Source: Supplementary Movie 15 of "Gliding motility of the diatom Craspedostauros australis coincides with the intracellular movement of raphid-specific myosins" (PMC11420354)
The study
Raphid diatoms glide on surfaces without external appendages. The authors tag actin and four raphid-specific myosins (CaMyo51A-D) with GFP in Craspedostauros australis, film living cells, and ask whether any of these proteins behaves as expected for a force generator.

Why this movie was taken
It is one of the examples used to compare where a tagged myosin goes inside the cell with what the cell itself is doing. The cell expresses CaMyo51D with GFP at its C-terminus and lies on a coverslip, imaged by TIRF microscopy, so only material near the glass is seen well. Upper panel: composite of GFP (green) and chloroplast autofluorescence (magenta), with cell displacement kept. Lower panel: GFP channel alone (grey), shifted and rotated using chloroplast tracking to remove cell movement; the black edges come from this registration. Printed clock 0.0 to 169.8 s; the methods give 100 ms per acquired frame, but many file frames are repeats. Scale bar 5 µm.

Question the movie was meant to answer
How does CaMyo51D-GFP signal move within the cell, if at all, and how does this relate to movement of the cell?

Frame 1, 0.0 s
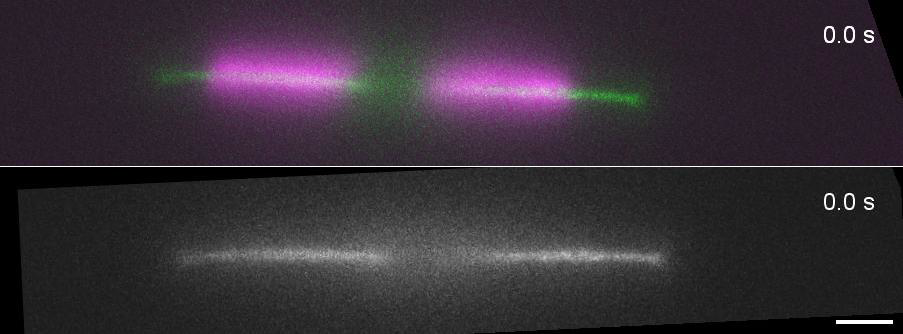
The cell is a raphid diatom, *Craspedostauros australis*, sealed in a rigid silica shell, so it cannot crawl by changing shape. It glides using the raphe, a lengthwise slit in the valve that is interrupted at the cell centre by a central nodule. In raphid diatoms, actin bundles run just beneath each raphe branch. In the prevailing model, myosins walk along them and pull, through the membrane, on adhesive mucilage strands that pass through the slit to the surface. If CaMyo51D helps drive this, its movement inside the cell should relate to gliding, with force-bearing motors expected to travel opposite to the cell.

Here CaMyo51D-GFP is concentrated in two thin, nearly collinear stretches, spanning about 43 µm together. This fits a pool along the raphe-associated actin, although neither actin nor the raphe is labelled here. The line breaks near mid-cell, between the two chloroplasts, where a diffuse haze probably reports unbound or out-of-focus protein around the nodule and central cytoplasm. The signal is slightly grainy, without a dominant cluster, and fainter toward one pole, perhaps because that end lies farther from the glass. One frame cannot show whether the cell is gliding or the myosin is moving.

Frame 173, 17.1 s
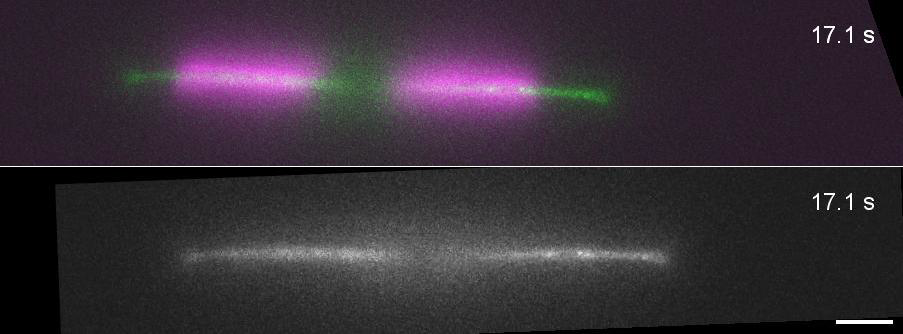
The diatom is gliding lengthwise toward the pole with the fainter CaMyo51D-GFP, covering about 2.8 µm while its two chloroplasts keep their spacing. The rigid shell moves as a unit, starting as a creep of roughly 0.1 µm/s for the first 11 s, then rising to about 0.3 µm/s. That is still slow: in other work, *C. australis* speeds peak around 2 µm/s (PMC13056149). The speed-up could mean more engaged motors or the release of an adhesive strand; neither is visible.

In the trailing branch, CaMyo51D-GFP moves poleward, opposite to gliding. Several clusters drift outward side by side; one travels about 6 µm beneath the chloroplast toward its outer edge, at roughly 0.35 µm/s during the creep and nearer 0.5 µm/s once the cell speeds up. This is the direction expected of force-bearing motors. That cluster outruns the cell, so it slips rearward over the glass, whereas another, clear from about 10 s, stays almost fixed over the glass, as if coupled to adhered mucilage. The leading branch shows only one faint cluster edging inward, also opposite to gliding but far slower than the cell.

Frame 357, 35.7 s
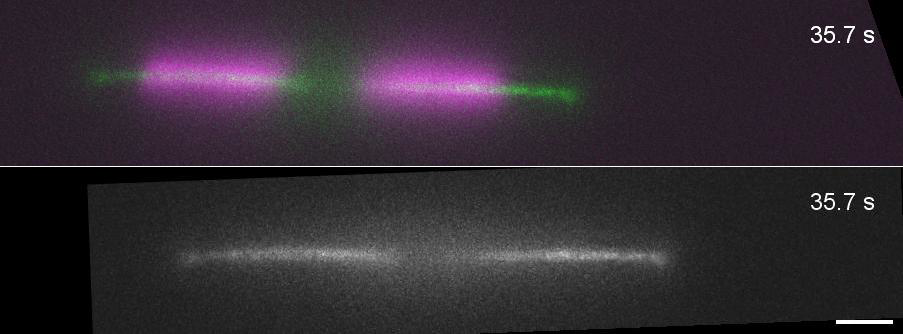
The diatom keeps gliding the same way but is losing drive: it advances about 2.9 µm, most of it by 23.4 s at roughly 0.3 µm/s, then drops to about 0.1 µm/s and nearly stalls by 35.7 s without reversing. A rigid cell coasts negligibly at this scale, so net propulsion has to be falling or resistance rising.

The slowdown coincides with a change in CaMyo51D direction in the leading branch. Until about 24 s its clearest cluster moves inward, opposite to gliding, like the trailing-branch clusters moving poleward, so the two branches agree. At about 24 s, near mid-cell, that inward motion gives way to poleward motion, and from about 28 s several clusters run outward at roughly 0.5 µm/s, in the same direction as the cell. The trailing branch meanwhile keeps sending clusters poleward, slowing to about 0.2 µm/s. CaMyo51D thus now moves from the centre toward both poles. If these motors bear force, the branches are pulling against each other, a natural reason for the drop in speed, though adhesive drag could also contribute and force itself is not visible.

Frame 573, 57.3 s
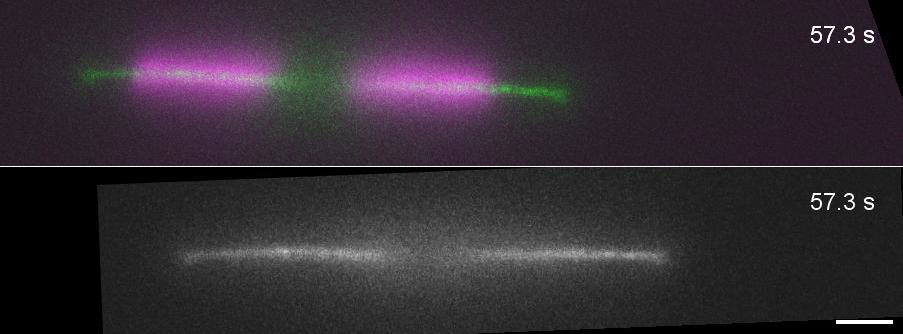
The diatom stays close to stalling, creeping only about 0.9 µm farther toward the same pole: roughly 0.07 µm/s until 42.9 s, then nearer 0.03 µm/s.

CaMyo51D is far from idle: it streams from the centre toward both poles. In the leading branch, clusters run outward beneath the chloroplast at about 0.4 to 0.5 µm/s, one covering about 7 µm between 35.7 and 50 s and another a similar distance by 57.3 s, where it forms the bright grain under that chloroplast. In the trailing branch, a cluster that appears near the chloroplast's inner part at 44 s moves about 5 µm outward at 0.3 µm/s, while those nearer the pole slow or pile up around 46.5 s. Opposed streams in the two halves, roughly ten times faster than the cell in the leading branch, fit a tug-of-war that nearly cancels net force; in other work *C. australis* reversals are attributed to such a contest between raphe branches (PMC13056149). Since the clusters move over the glass while the shell barely does, many are either uncoupled from adhered mucilage or pulling strands that slip. Adhesive holding of the shell remains possible.

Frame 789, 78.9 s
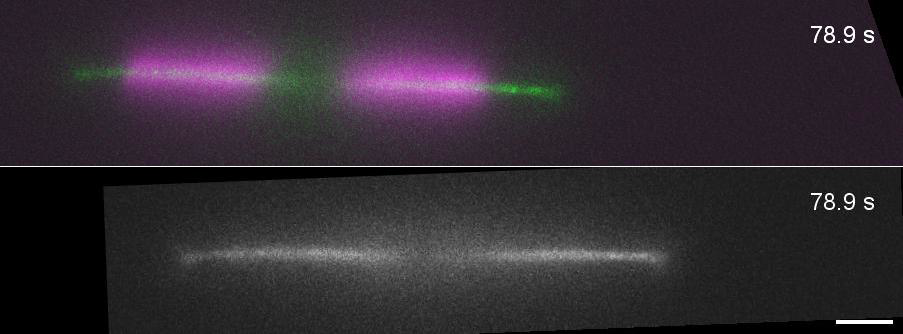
The diatom has effectively stopped: it advances only about 0.6 µm toward the same pole, mostly by 64.5 s at roughly 0.07 µm/s, then stays within about 0.15 µm for the next 14 s without reversing.

CaMyo51D keeps moving poleward in the trailing branch even though the cell does not. One cluster covers about 3.5 µm toward the pole at 56.4 to 60.9 s, at about 0.8 µm/s. A clearer run follows from 69 to 78.9 s: a cluster starts beneath the chloroplast, passes its outer edge around 75 s and ends near the pole, over 8 µm at about 0.9 µm/s. The shell did not recoil from either run, so these motors were not driving it, or their pull was balanced or lost through slipping strands.

In the leading branch, poleward transport dies out: the bright cluster under the chloroplast slows at about 59 s and then creeps outward by only a micrometre, thinning but still detectable to the end of the interval. Motors may have detached or met a favoured binding site there. At about 78 s, near the trailing pole, part of the signal begins to turn back toward mid-cell.

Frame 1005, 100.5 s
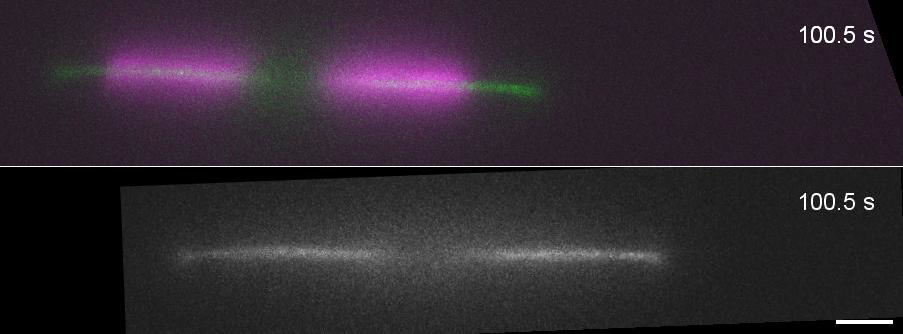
CaMyo51D transport in the trailing branch has switched direction. Starting from near the pole at about 78 s, bright clusters stream inward: one runs about 10 µm toward mid-cell by 91 s at roughly 0.8 µm/s, with others behind it, and the whole branch brightens. From about 87 s the leading branch also sends clusters poleward at nearly 0.6 µm/s, which stop beneath the chloroplast around 98 s. From then on the motors of both branches move the same way along the cell.

The diatom, however, creeps about 1.6 µm toward its old leading pole, near 0.15 µm/s around 82 to 87 s, then barely moves after 93.3 s. CaMyo51D is therefore travelling with the cell, not against it, the reverse of what simple force-bearing motors should do. These runs may carry little load because their strands are not anchored, other motors may still drive the creep, or they may be pulling against it, which would fit the cell coming to a halt soon after both branches agree. None of these forces is visible. A motor that walks only one way along actin would need oppositely oriented filaments, or a carrier, to reverse like this.

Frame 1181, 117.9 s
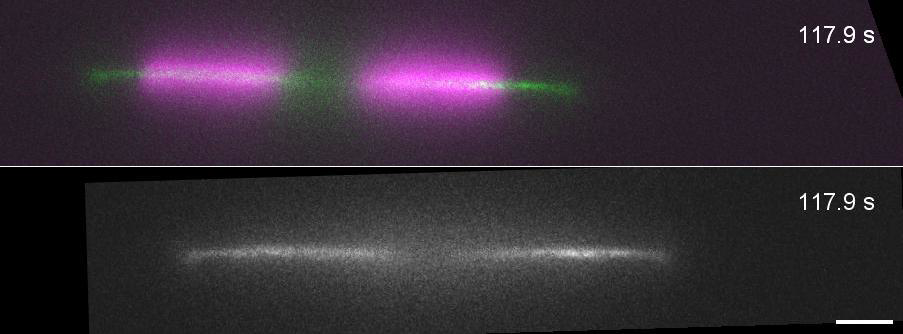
The diatom has reversed, now gliding away from the fainter pole it had been following. It holds within about 0.1 µm until roughly 112 s, edges back only about 0.2 µm by 115.2 s, then covers nearly 3 µm by 117.9 s, about 1.1 µm/s and its fastest run so far.

CaMyo51D moves before the cell does. In the formerly trailing, now leading branch, a few clusters drift inward near the pole from about 100 s, more gather there from about 109 s, and from about 112 s the bright group travels inward at roughly 0.7 µm/s and then faster, reaching beneath the chloroplast by 117.9 s. From about 114 s a broad band in the other branch runs poleward at about 1.4 µm/s. Both branches now carry CaMyo51D the same way, opposite to the new gliding, and during the launch the grains move at nearly the cell's speed, as expected of motors pulling on anchored strands. Agreement between branches thus accompanies the reversal, but an adhesive strand letting go could have timed it. One small cluster runs outward at 112.5 to 116.4 s as the inward group approaches, so a single branch carries both directions at once.

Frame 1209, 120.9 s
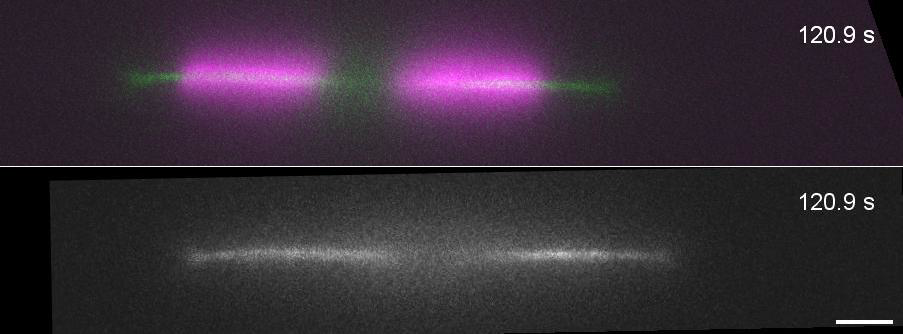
The diatom is now in sustained reverse gliding: the shell advances roughly 3.3 µm at about 1.1 µm/s, with no pause, so the reversal has become a stable drive and not just a recoil from a released adhesive strand.

Both branches carry CaMyo51D rearward. In the leading branch the bright group moves inward beneath the chloroplast, its clusters at about 1.2 to 1.5 µm/s, slightly faster than the cell, so it stays nearly fixed over the glass with a little rearward slip, as expected if motors pull on adhesive strands anchored there. In the trailing branch a dimmer band continues poleward at about 1.5 to 1.7 µm/s and reaches the chloroplast's outer edge and beyond by about 121 s. This agreement in direction between the two halves is what coordinated force production predicts, although passive carriage by other motors would look the same.

The leading branch empties behind the moving group: the stretch beyond the chloroplast dims and the clusters lose contrast by 120.9 s, although gliding stays fast. The group therefore behaves as a wave leaving the pole and not as local binding beneath the chloroplast.

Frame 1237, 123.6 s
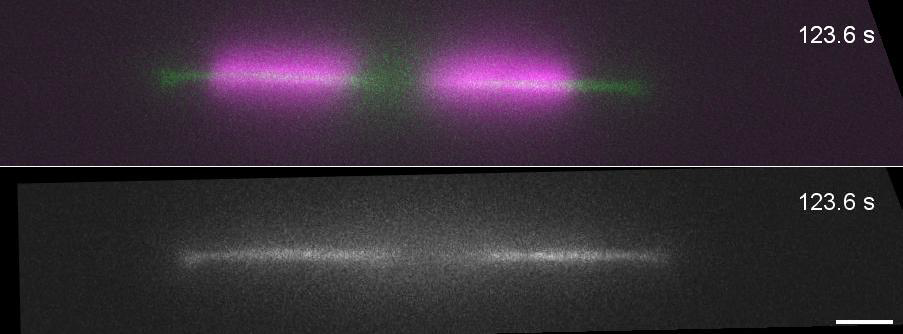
The diatom keeps gliding in the reversed direction, covering about 2.5 µm at close to 1 µm/s, slowing toward the end, with no pause or turn. Its motors therefore sustain net drive as the bright clusters seen around the turnaround fade.

In the leading branch the remnant of the CaMyo51D-GFP group continues inward, its centre shifting roughly 2.5 µm toward mid-cell, close to the distance the cell advances, so it still lies nearly fixed over the glass. Finer grains behind it also move inward, at about 1.5 µm/s. This favours motors moving against gliding, probably with some coupled to adhered mucilage, though passive carriage along actin could look similar. Progressive recruitment is less likely, because the stretch nearer the pole stays depleted.

The signal then becomes more even along this branch, consistent with motors dispersing or releasing as they near the inner end of the branch. In the trailing branch the poleward band has reached the pole by about 122 s, and no further path can be followed there, so continued directed movement in that half is unresolved.

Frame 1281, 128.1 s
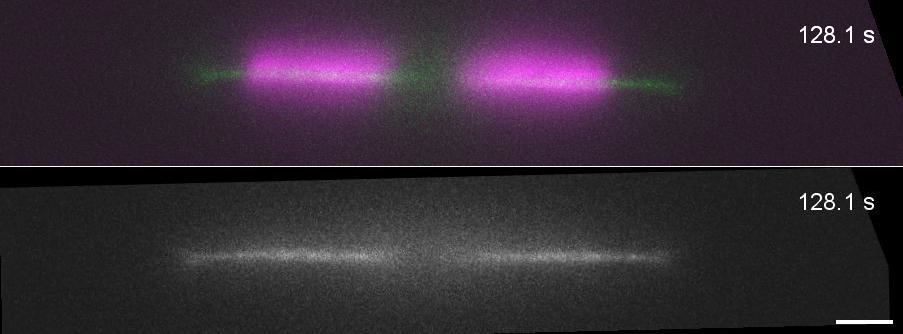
The diatom keeps gliding in its reversed direction, covering about 3.0 µm. It first eases to roughly 0.5 µm/s until about 125 s, then recovers to around 0.8 µm/s. A small dip without a stop or turn suggests a brief rise in adhesive drag or loss of engaged motors, followed by recovery; neither is visible.

In the leading branch, CaMyo51D-GFP loses its remaining bright clusters, and by 128.1 s both branches look similarly strong, with the central haze unchanged and no build-up behind mid-cell. Directed transport has not stopped, however: faint grains still stream inward at about 1.3 µm/s, opposite to gliding and roughly twice the cell's speed, so they slip rearward over the glass instead of staying fixed on it. They may be unloaded motors or motors pulling strands that slip. No path can be followed in the trailing branch.

The cell picks up speed as the bright clusters disappear, so cluster brightness does not set gliding speed. Drive may come from these dimmer moving motors or from the untagged myosins.

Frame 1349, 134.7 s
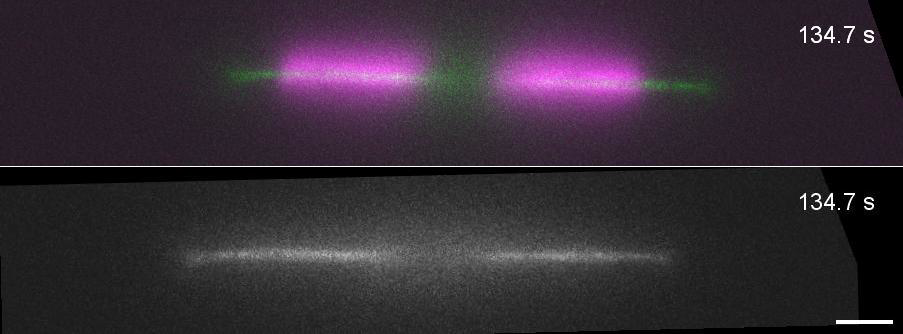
The diatom keeps gliding in its reversed direction but loses net drive, advancing about 3.0 µm without a pause or turn. It starts near 0.8 µm/s, slows past 130 s, then creeps at roughly 0.3 µm/s before picking up slightly at the end. Because a cell this small barely coasts, the slowing implies fewer engaged motors, more opposing pull or more adhesive drag; the movie cannot separate these.

CaMyo51D still moves inward along the leading branch, at about 1.2 µm/s. From 132 s one cluster can be followed from near the pole: it crosses the chloroplast's outer edge and has covered about 3 µm by 134.7 s at roughly 1 µm/s, opposite to gliding and about three times the cell's speed. Rearward transport therefore persists unchanged while gliding slows, so many of these motors are not tightly coupled to the glass, or the strands they pull are slipping.

The trailing branch has become slightly stronger than the leading one, where the signal keeps falling. That could be redistribution of motors, but that half's chloroplast also brightens a little relative to the other, so the cell's tilt or illumination probably contributes.

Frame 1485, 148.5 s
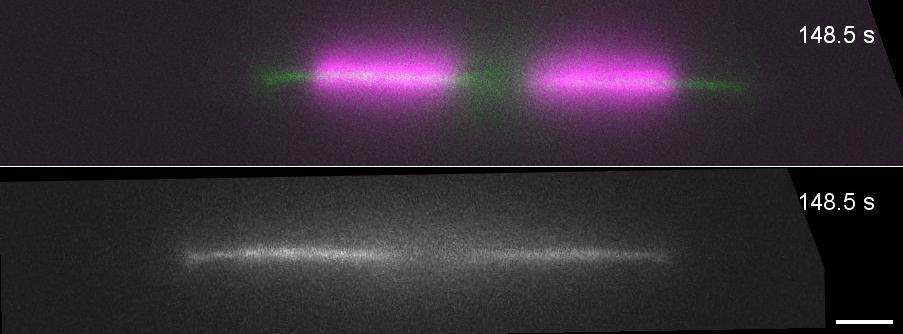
The diatom stalls and then restarts in the same direction, so its net drive can drop out and return without reversing. It covers about 1.4 µm by 137.1 s, at roughly 0.6 µm/s, then only about 0.5 µm over the next 9 s, before gliding another 1 µm or so by 148.5 s, near 0.5 µm/s.

CaMyo51D directions change with the stall. Inward streaming in the leading branch continues to about 140 s and then lapses. In the trailing branch a cluster runs inward from near the chloroplast's outer edge at 139.5 to 143.4 s, about 6 µm at 1.5 µm/s, in the gliding direction and so against the expected drive; a weak cluster near the leading pole also drifts that way at 138 to 142 s. From about 143 s a trailing-branch cluster instead moves poleward, at about 0.6 µm/s, before the cell restarts near 146.5 s, and speeds to 0.8 µm/s as gliding resumes. This order fits opposing motors giving way to cooperating ones, though these are single clusters and adhesion could also hold and release the shell.

CaMyo51D-GFP stays brighter in the trailing branch through both stall and restart, so that asymmetry does not predict drive or braking.

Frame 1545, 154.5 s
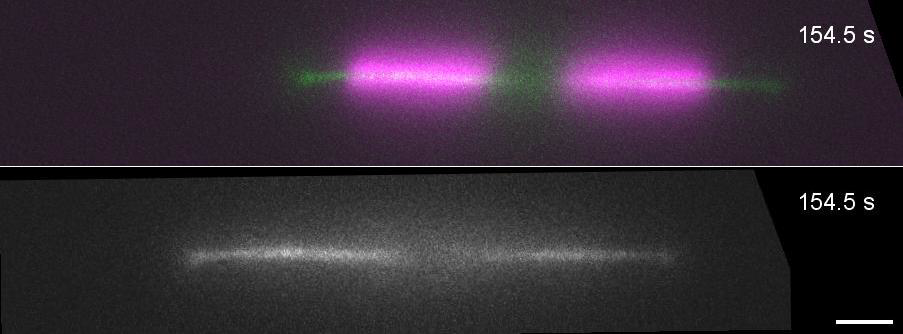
The diatom now glides in its reversed direction, so the restart has settled into sustained drive. The shell advances about 3.0 µm at close to 0.5 µm/s with no clear stop or turn, roughly half its speed just after the reversal.

CaMyo51D again moves opposite to gliding in both branches. In the trailing branch the cluster that set off during the stall continues poleward at about 0.7 µm/s and passes the chloroplast's outer edge by 154 s, somewhat faster than the cell, so it drifts slowly rearward over the glass. In the leading branch faint inward streaks have returned: from about 149 s they cross some 7 µm, from near the pole to beneath the chloroplast, at about 1.4 µm/s, nearly three times the gliding speed. Coordinated rearward transport thus accompanies the resumed glide, but the mismatch in speeds means many motors are slipping or unloaded.

Another cluster makes a quick poleward run at 151.2 to 152.7 s and joins a bright spot beneath the trailing chloroplast, about 5 µm inside its outer edge, which stays put. This may be a favoured binding site or a spot lying closer to the glass. The trailing branch remains the stronger one.

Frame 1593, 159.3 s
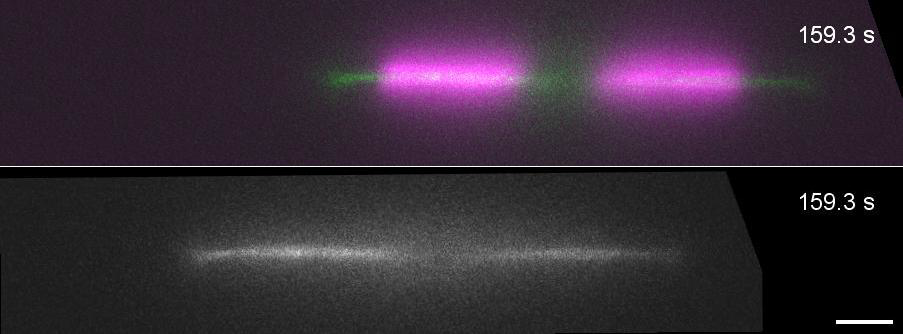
The diatom sustains its reversed glide with no stop or turn, advancing another 2.8 µm or so at 0.5 to 0.6 µm/s, so net drive and drag remain roughly balanced.

In the trailing branch, still the brighter one, CaMyo51D-GFP keeps recurring beneath the chloroplast about 5 µm inside its outer edge, where a cluster already sat at 152 to 155 s. From about 157 s the bright spot shifts some 0.7 to 0.9 µm toward the trailing pole by 158.4 s, about the cell's own speed, so it stays nearly fixed over the glass during that step, as expected for a motor coupled to adhered mucilage. By 159.3 s, however, a weaker spot lies back at the original place, so the cluster either returned or another bound there. This looks like a favoured binding site, or a place closer to the glass, that briefly releases motors rearward.

The leading branch continues to carry faint grains inward at about 1.5 µm/s, faster than the cell and opposite to gliding. Rearward transport is therefore present in this interval, although its brightest feature is largely stationary in the cell and gliding shows no matching change.

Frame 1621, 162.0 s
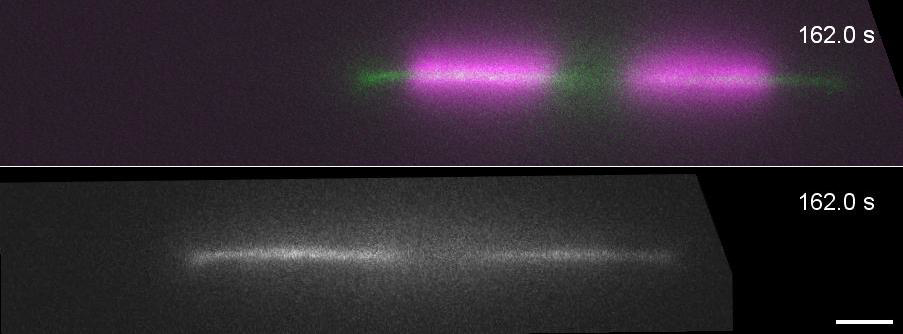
The diatom briefly gains net drive without changing direction. It covers about 2.6 µm, surging to about 1.2 µm/s from 159.6 to 161.1 s, then easing back to roughly 0.6 µm/s. That peak matches its speed just after the reversal. Such a short burst suggests that a drag-producing adhesive strand let go or that more motors pulled together for a second or two; neither is visible.

CaMyo51D continues to move inward along the leading branch through the burst, as faint streaks at about 2 µm/s, opposite to gliding and still faster than the cell. Their speed relative to the cell is somewhat higher than the roughly 1.5 µm/s just before, in the direction expected of motors contributing to the surge, but over so few frames this is only suggestive.

In the trailing branch, which stays brighter, the spot about 5 µm inside the chloroplast's outer edge weakens but remains at that place instead of being swept almost 2 µm rearward, so it was not fixed to the glass during the burst. A fast run therefore needs no bright clusters in the leading branch, and the most conspicuous cluster need not be a load-bearing one.

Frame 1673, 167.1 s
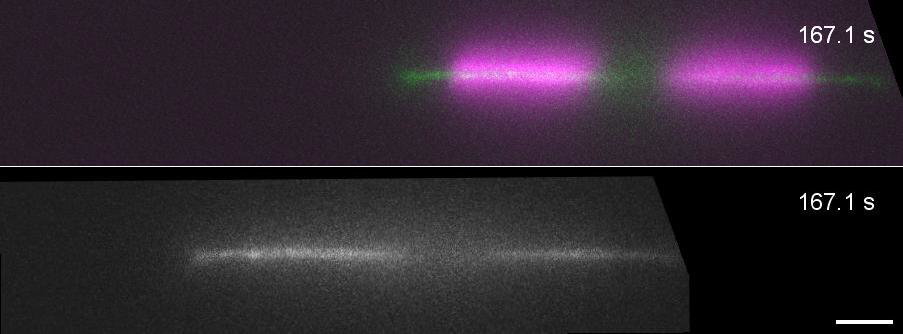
The diatom regains drive in the same direction, advancing about 3.7 µm: it starts near 0.4 µm/s, then from about 163.8 s holds roughly 0.8 to 0.9 µm/s with no stop or turn. More engaged motors or a released adhesive strand could explain this.

In the trailing branch a CaMyo51D-GFP cluster now leaves the place beneath the chloroplast, about 5 µm inside its outer edge, where bright signal had lingered. It sets off near 163.5 s, as the cell speeds up, and runs without a break toward the trailing pole, lying about 1 µm inside the edge by 167.1 s. Its speed rises from about 0.9 to 1.2 µm/s, opposite to gliding and close to or slightly above the cell's own speed, so it stays nearly fixed over the glass with some rearward slip. That is expected of motors pulling on adhered mucilage, though a cluster dragged along by other motors would look the same.

The leading branch carries fainter grains inward at the same time, at about 1.6 µm/s. Both halves thus move CaMyo51D against gliding as drive increases, but the leading-branch motors outrun the cell by about twofold and cannot all be anchored to the glass.

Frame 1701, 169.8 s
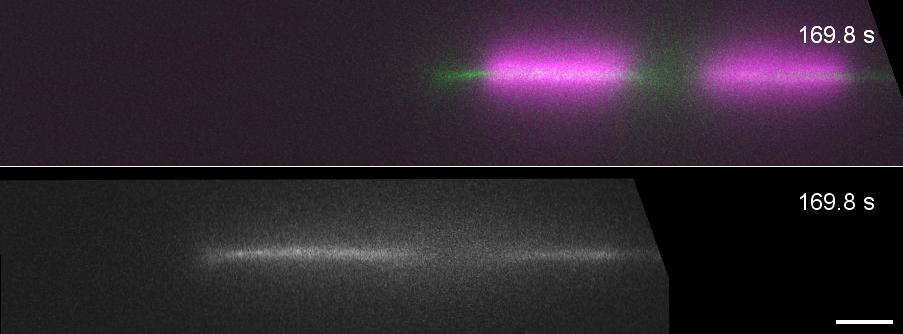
The diatom ends the movie in strong reverse gliding, covering about 3 µm at a steady 1.1 µm/s, so its net drive is again as high as just after the reversal.

In the trailing branch the CaMyo51D-GFP cluster continues poleward, crossing the chloroplast's outer edge at 168.0 s and lying about 1.2 µm beyond it by 168.6 s, at roughly the gliding speed and so nearly fixed over the glass. A spot then stays about 1.3 µm beyond the edge until the end, while the cell advances another micrometre or more. If it is the same cluster, it has stopped within the cell and is now being carried along with the shell, as if it had lost its hold on the glass or met a binding site near the pole; a different cluster bound there is also possible. (Registration lags the cell by about 1 µm here, so I measure from the chloroplast.)

The leading branch still shows faint inward streaks at about 1.5 µm/s, although its tip is leaving the field. Rearward movement in both halves during this fast glide fits force-bearing CaMyo51D, but passive carriage remains possible.

